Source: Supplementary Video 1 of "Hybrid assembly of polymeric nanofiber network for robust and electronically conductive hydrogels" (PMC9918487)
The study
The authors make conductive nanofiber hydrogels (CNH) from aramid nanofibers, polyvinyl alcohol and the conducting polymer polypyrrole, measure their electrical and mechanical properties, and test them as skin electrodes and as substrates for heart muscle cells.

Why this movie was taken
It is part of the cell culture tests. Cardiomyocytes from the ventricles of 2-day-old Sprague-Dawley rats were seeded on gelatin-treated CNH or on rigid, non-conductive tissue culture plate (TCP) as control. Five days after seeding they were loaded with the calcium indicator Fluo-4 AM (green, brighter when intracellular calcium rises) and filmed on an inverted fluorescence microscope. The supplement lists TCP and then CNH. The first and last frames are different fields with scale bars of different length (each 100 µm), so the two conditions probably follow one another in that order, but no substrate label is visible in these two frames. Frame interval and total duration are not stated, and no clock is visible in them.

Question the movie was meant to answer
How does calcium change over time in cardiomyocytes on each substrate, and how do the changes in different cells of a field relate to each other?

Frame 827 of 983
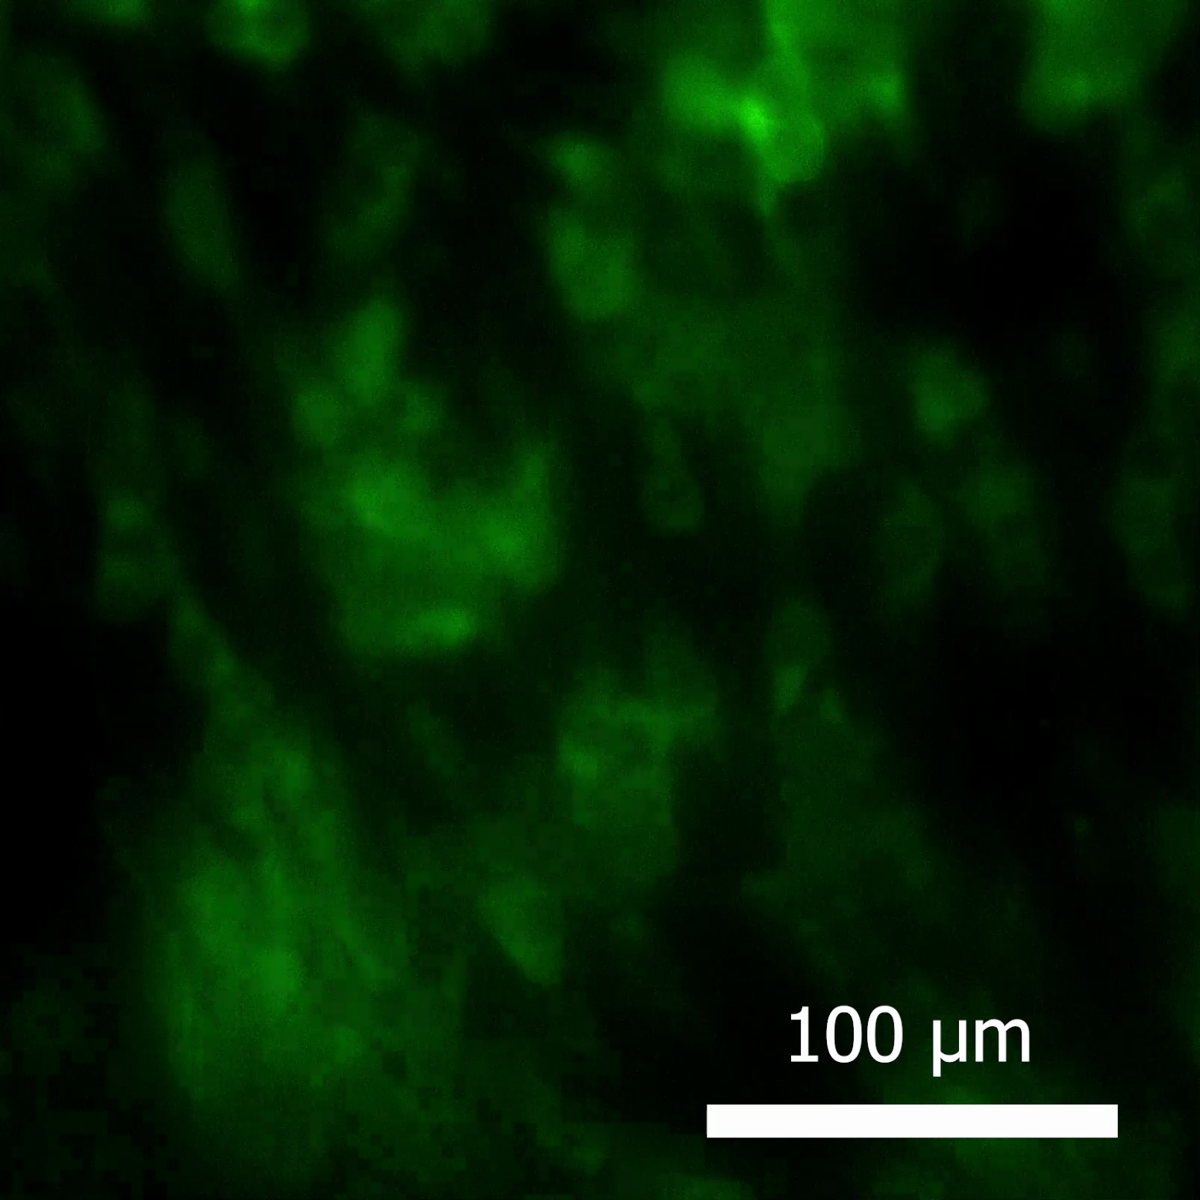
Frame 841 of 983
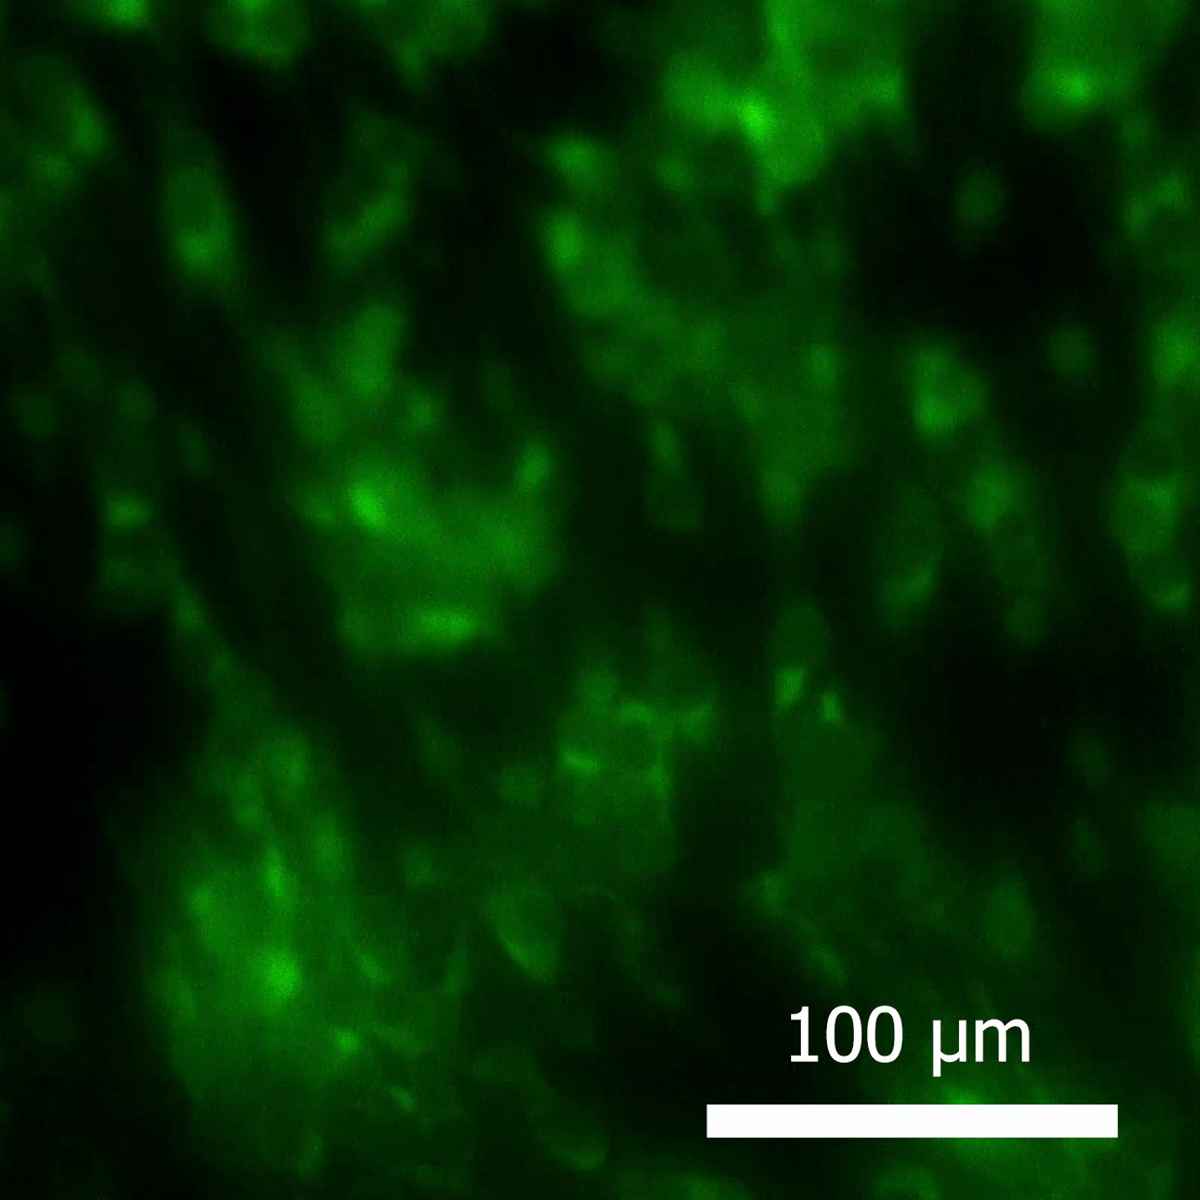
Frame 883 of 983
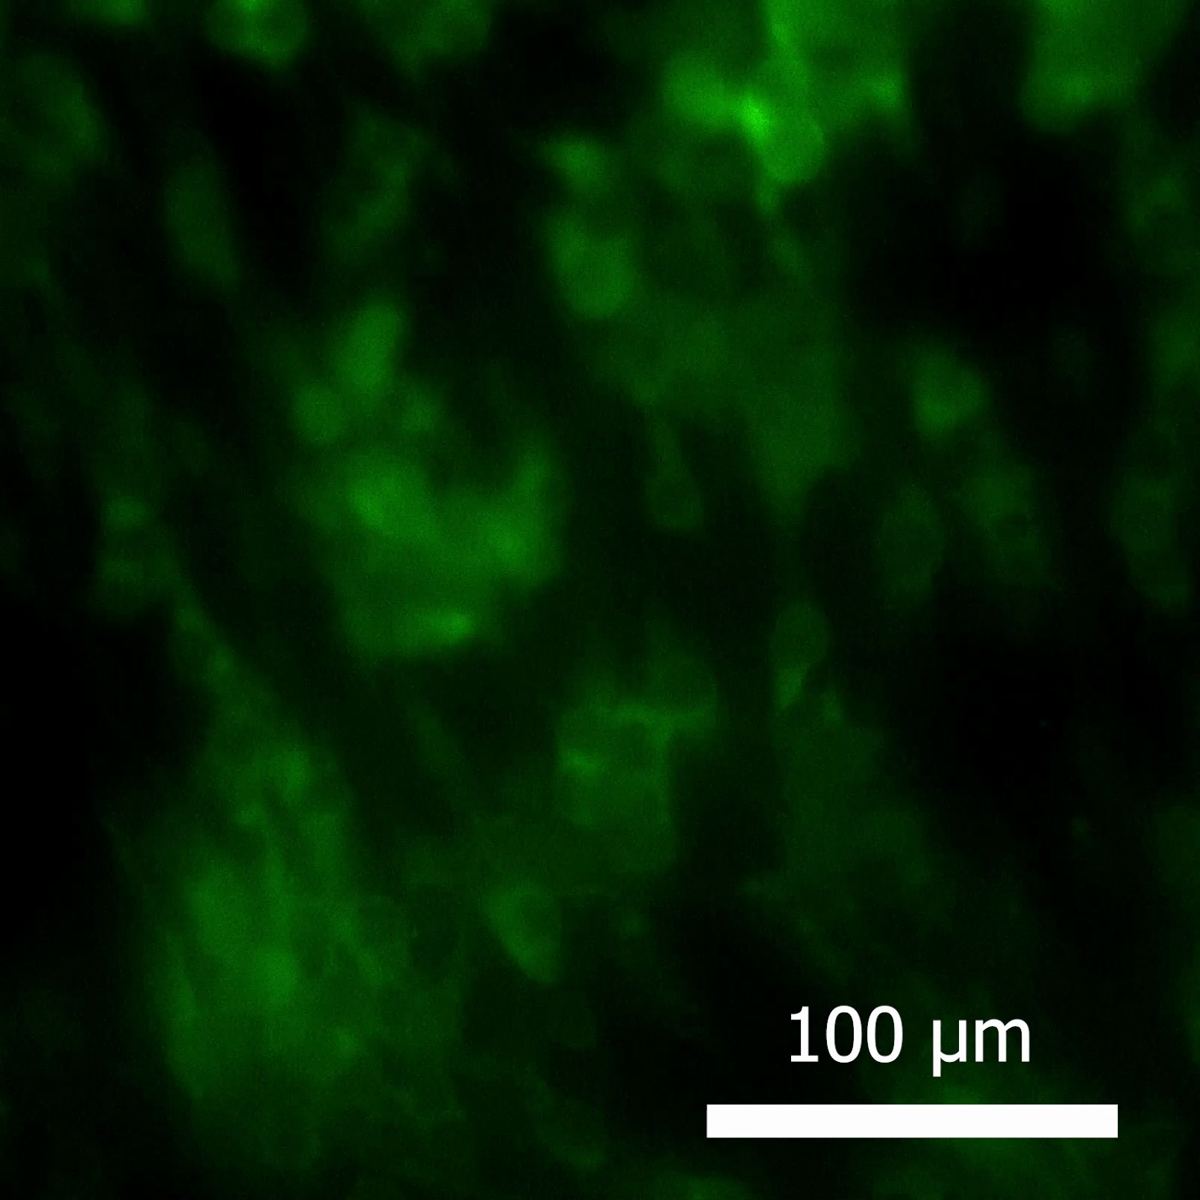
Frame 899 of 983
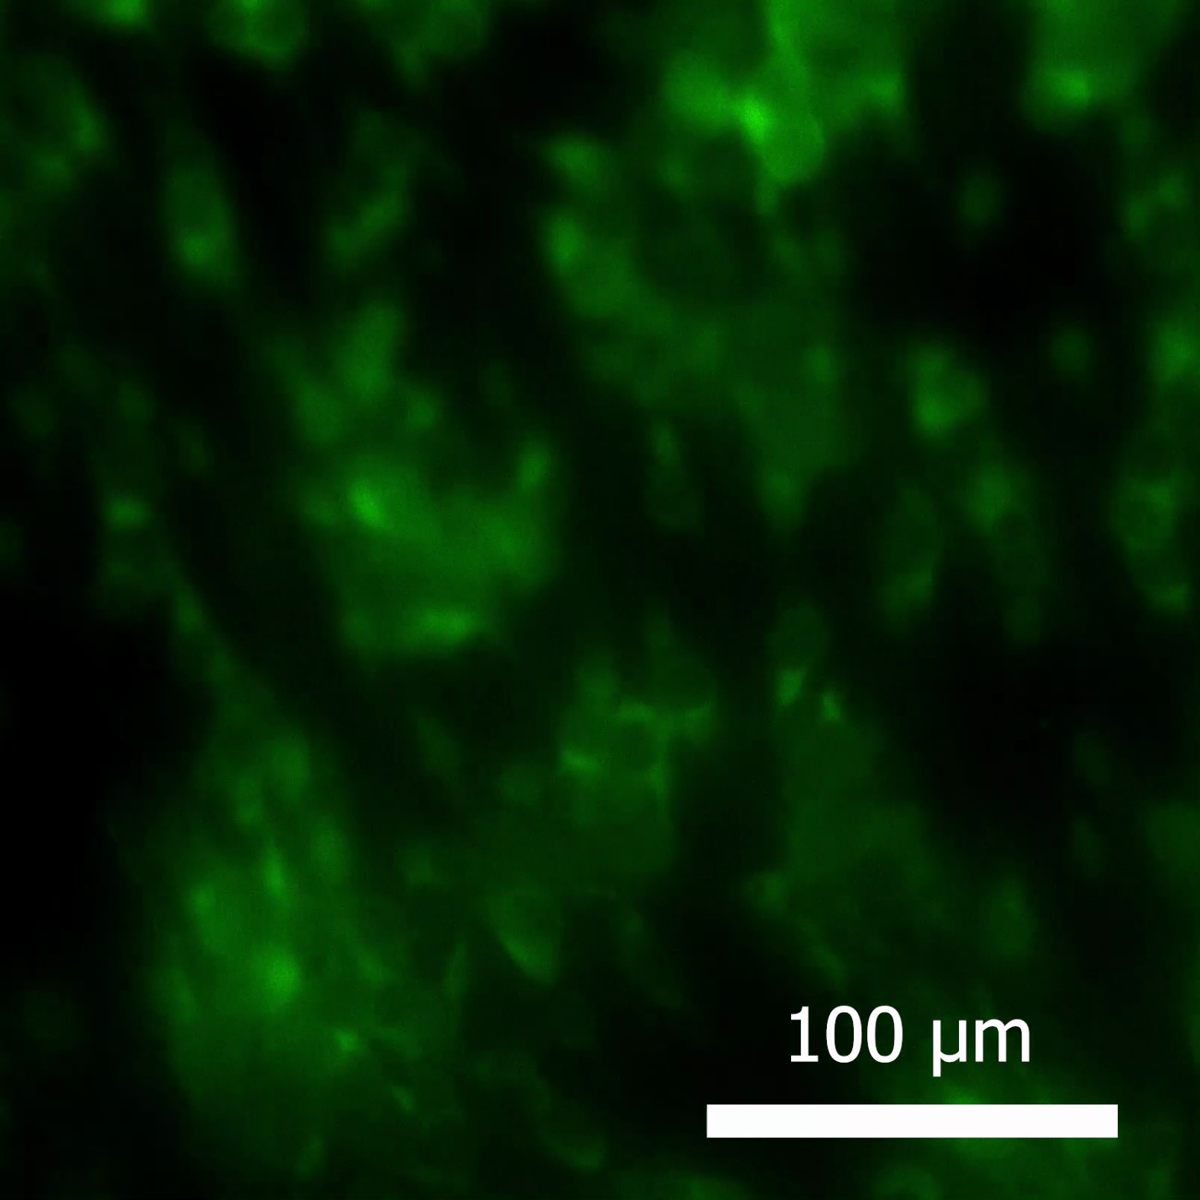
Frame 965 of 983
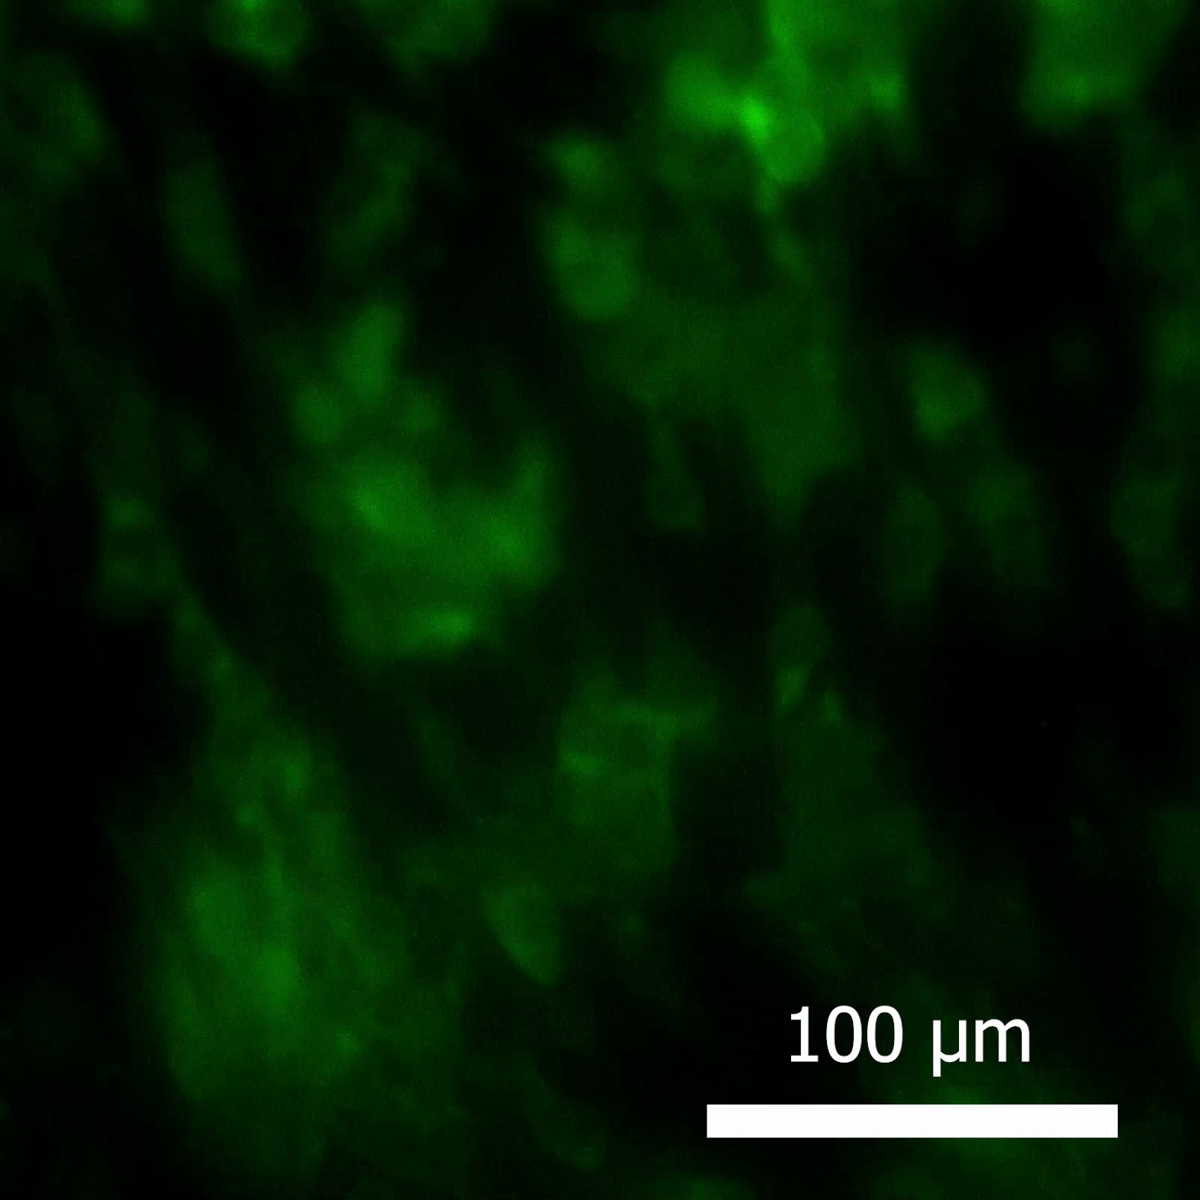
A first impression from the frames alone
Resting calcium creeps up across all beating islands before each beat, with one creep that sinks back before the longest pause. Seen: Fluo-4 rises gradually before the beats near 828, 885 and 966. By 827 and by 883 it has risen by about a fifth to a third; by 965 by about a tenth. The edge patch rises only 2 to 3%, which argues against illumination. A rise of a few percent near 925 to 935 sinks back by 941, about when a 57-frame rhythm would have fired, and the beat comes only near 966. Ventricular sheets normally rest at fairly flat calcium between beats; slow pre-beat calcium rise is described in pacemaker cells. Inference: one unstable source may approach threshold, fail once and succeed later, or the whole tissue may leak reticulum calcium. That all islands creep together, not just one source, is the puzzling part. Slow tissue movement into focus or frame blending in the video could mimic it.

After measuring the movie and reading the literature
Heart-cell patch's calcium ramps up before beats
In one field of cultured newborn-rat heart cells on a conductive gel, calcium climbs smoothly before each of three beats, about twice as strongly or more across most of the field than in a neighbouring area that also beats, and one small climb sinks back without a beat.

Cause and mechanism cannot be tested in this movie: there is no voltage, reference dye or drug, only half the frames were decoded, and the other movie has no calcium signal. What follows is one field with three beats.

The creep is real. Fluo-4 rises smoothly and ever faster before 3 of 3 beats, and in 190 of 190 beating tiles. By frame 883 the named islands stand 33-50% above their minimum. A smaller rise, about 2% of beat height, crests at 925-931 and sinks back by 943. It exceeds three noise units in 160 of 190 tiles. It crests some 10-16 frames before a 56-frame rhythm would have fired, so a beat missed on schedule is not shown.

The creep is uneven. I sorted tiles on beats 1 and 3 and tested them on beat 2 and the bump. The lowest 38 tiles, mostly at the right and lower right, reach 8.4% of beat height before beat 2 against 18.7% in the other 152; the bump appears in 14 of 38 against 146 of 152. Along one line the creep drops from 18% to 5% in about 25 micrometres. My earlier wording that neighbours stay flat was too strong: once the previous beat's decay is subtracted, the lower-right cells creep half as much as the domain before beat 2, though far less before beat 3 (1.5 against 9.9%).

Artefacts fit poorly. Shifts are sub-pixel. The creep image resembles the beat image (r about 0.8), not the resting image (r about 0.45). A rise that subsides cannot be blended from a beat. A little stray light or defocus may contribute.

Does creep mark where beats start? Weakly. Tiles with more creep complete more of the upstroke in the first step (rho 0.42-0.61), and in the other gel field creep is stronger on the right, with the same tendency in 4 of 4 beats (rho 0.29-0.47). Against this, the 15 tiles with most creep and the 15 earliest share only 1, 6 and 4 members, and no cell consistently leads. I therefore infer a coupled, pacemaker-like region at about 60%, and that it starts the beat at about 45%. Synchronised store release after the previous beat is the main rival and may be the same process; gap-junction coupling would explain why islands creep together, but is untested.

The paper reports only synchronous excitation; Fig. 5, Supplementary Fig. 19 and the remaining files examined add no ramp or failed event. The nearest paper opened treats sub-threshold calcium communities in sinoatrial tissue; ventricular cultures with focal initiation and clock-like irregular beating are known. What remains new is the map of a graded ramp and one abortive ramp: a new example of a known kind.

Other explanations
1. Post-beat spontaneous store release, synchronised across coupled cells (delayed-afterdepolarisation-like or leak), about 27%. For: the second and third rises begin at similar delays after the preceding upstroke (about 38-40 and 32-34 frames; n = 2) and one subsides. Against: smooth ramp, no waves resolved, though blur could hide them. It cannot be separated from explanation 1 here and may be the same process.
2. Tissue motion or defocus, about 4%. Against: sub-pixel shifts; resting-image and blur terms <=0.44 vs 3.7 for the transient image in creep 2. For: sharpness does drift (0.068 to 0.060), and in creep 3 the resting term (0.43 vs 1.85) is not nil.
3. Stray light from a beating cluster out of plane, about 5%: may explain part of the low-level creep in the neighbour, not cell-shaped creep.
4. Frame blending or compression, about 3%: blending spans one or two frames and cannot make a rise that subsides without a beat. Compression may add small steps.
5. Illumination change, about 1%: creep does not scale with resting brightness.

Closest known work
Nearest: PMC9780451 (opened, passages), model and review of sinoatrial tissue: sub-threshold calcium signals in cell communities sum to threshold; cites Bychkov 2020 (PMC9665107, could not be opened). Same: community-level diastolic calcium before beats, sub-threshold events. Differs: sinoatrial tissue, heterogeneous local releases; here a smooth, graded ramp in ventricular culture.
PMC6062622 (opened, passages): diastolic release synchronises among neighbouring cells in rat trabeculae and triggers a propagated contraction. Differs: paced, isoproterenol plus caffeine.
PMC4452796 (opened, passages): Fluo-4 mapping of neonatal rat monolayers, focal initiation sites, variable intervals. Same cells and dye; no pre-beat ramp in the passages read.
PMC9541716 (opened, passages): murine ventricular cultures with voltage and calcium clocks, irregular intervals, pauses; electrical recording.
PMC6864514 (opened, passages): TBX18 pacemaker spheroids from neonatal rat ventricular cells; activation maps only in passages read.
PMC3695077, PMC5612473 (abstract openings only): diastolic releases in sinoatrial cells.
Left as new: the tile map of a graded pre-beat ramp plus one abortive ramp in a spontaneously beating ventricular culture, in one field.

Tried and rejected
Motion/focus by registration (a check failed on a library argument). Regression on transient, resting, gradient and blur images (bump R2 only 0.28). A single starting cell: early-fraction maps repeat weakly (r 0.05, 0.24, 0.42). A fixed take-off level. My first statement that neighbours 'stay almost flat': withdrawn, since all 190 tiles creep and decay correction leaves a two-fold difference in beat 2. My first domain/non-domain split used creep 2 itself and was circular; replaced by sorting on beats 1 and 3. Identity of most-creeping and earliest tiles: poor overlap. Abortive bump as a beat missed on schedule: crests too early. Motion in Video 2: too noisy. Slope versus time to beat: only three beats.

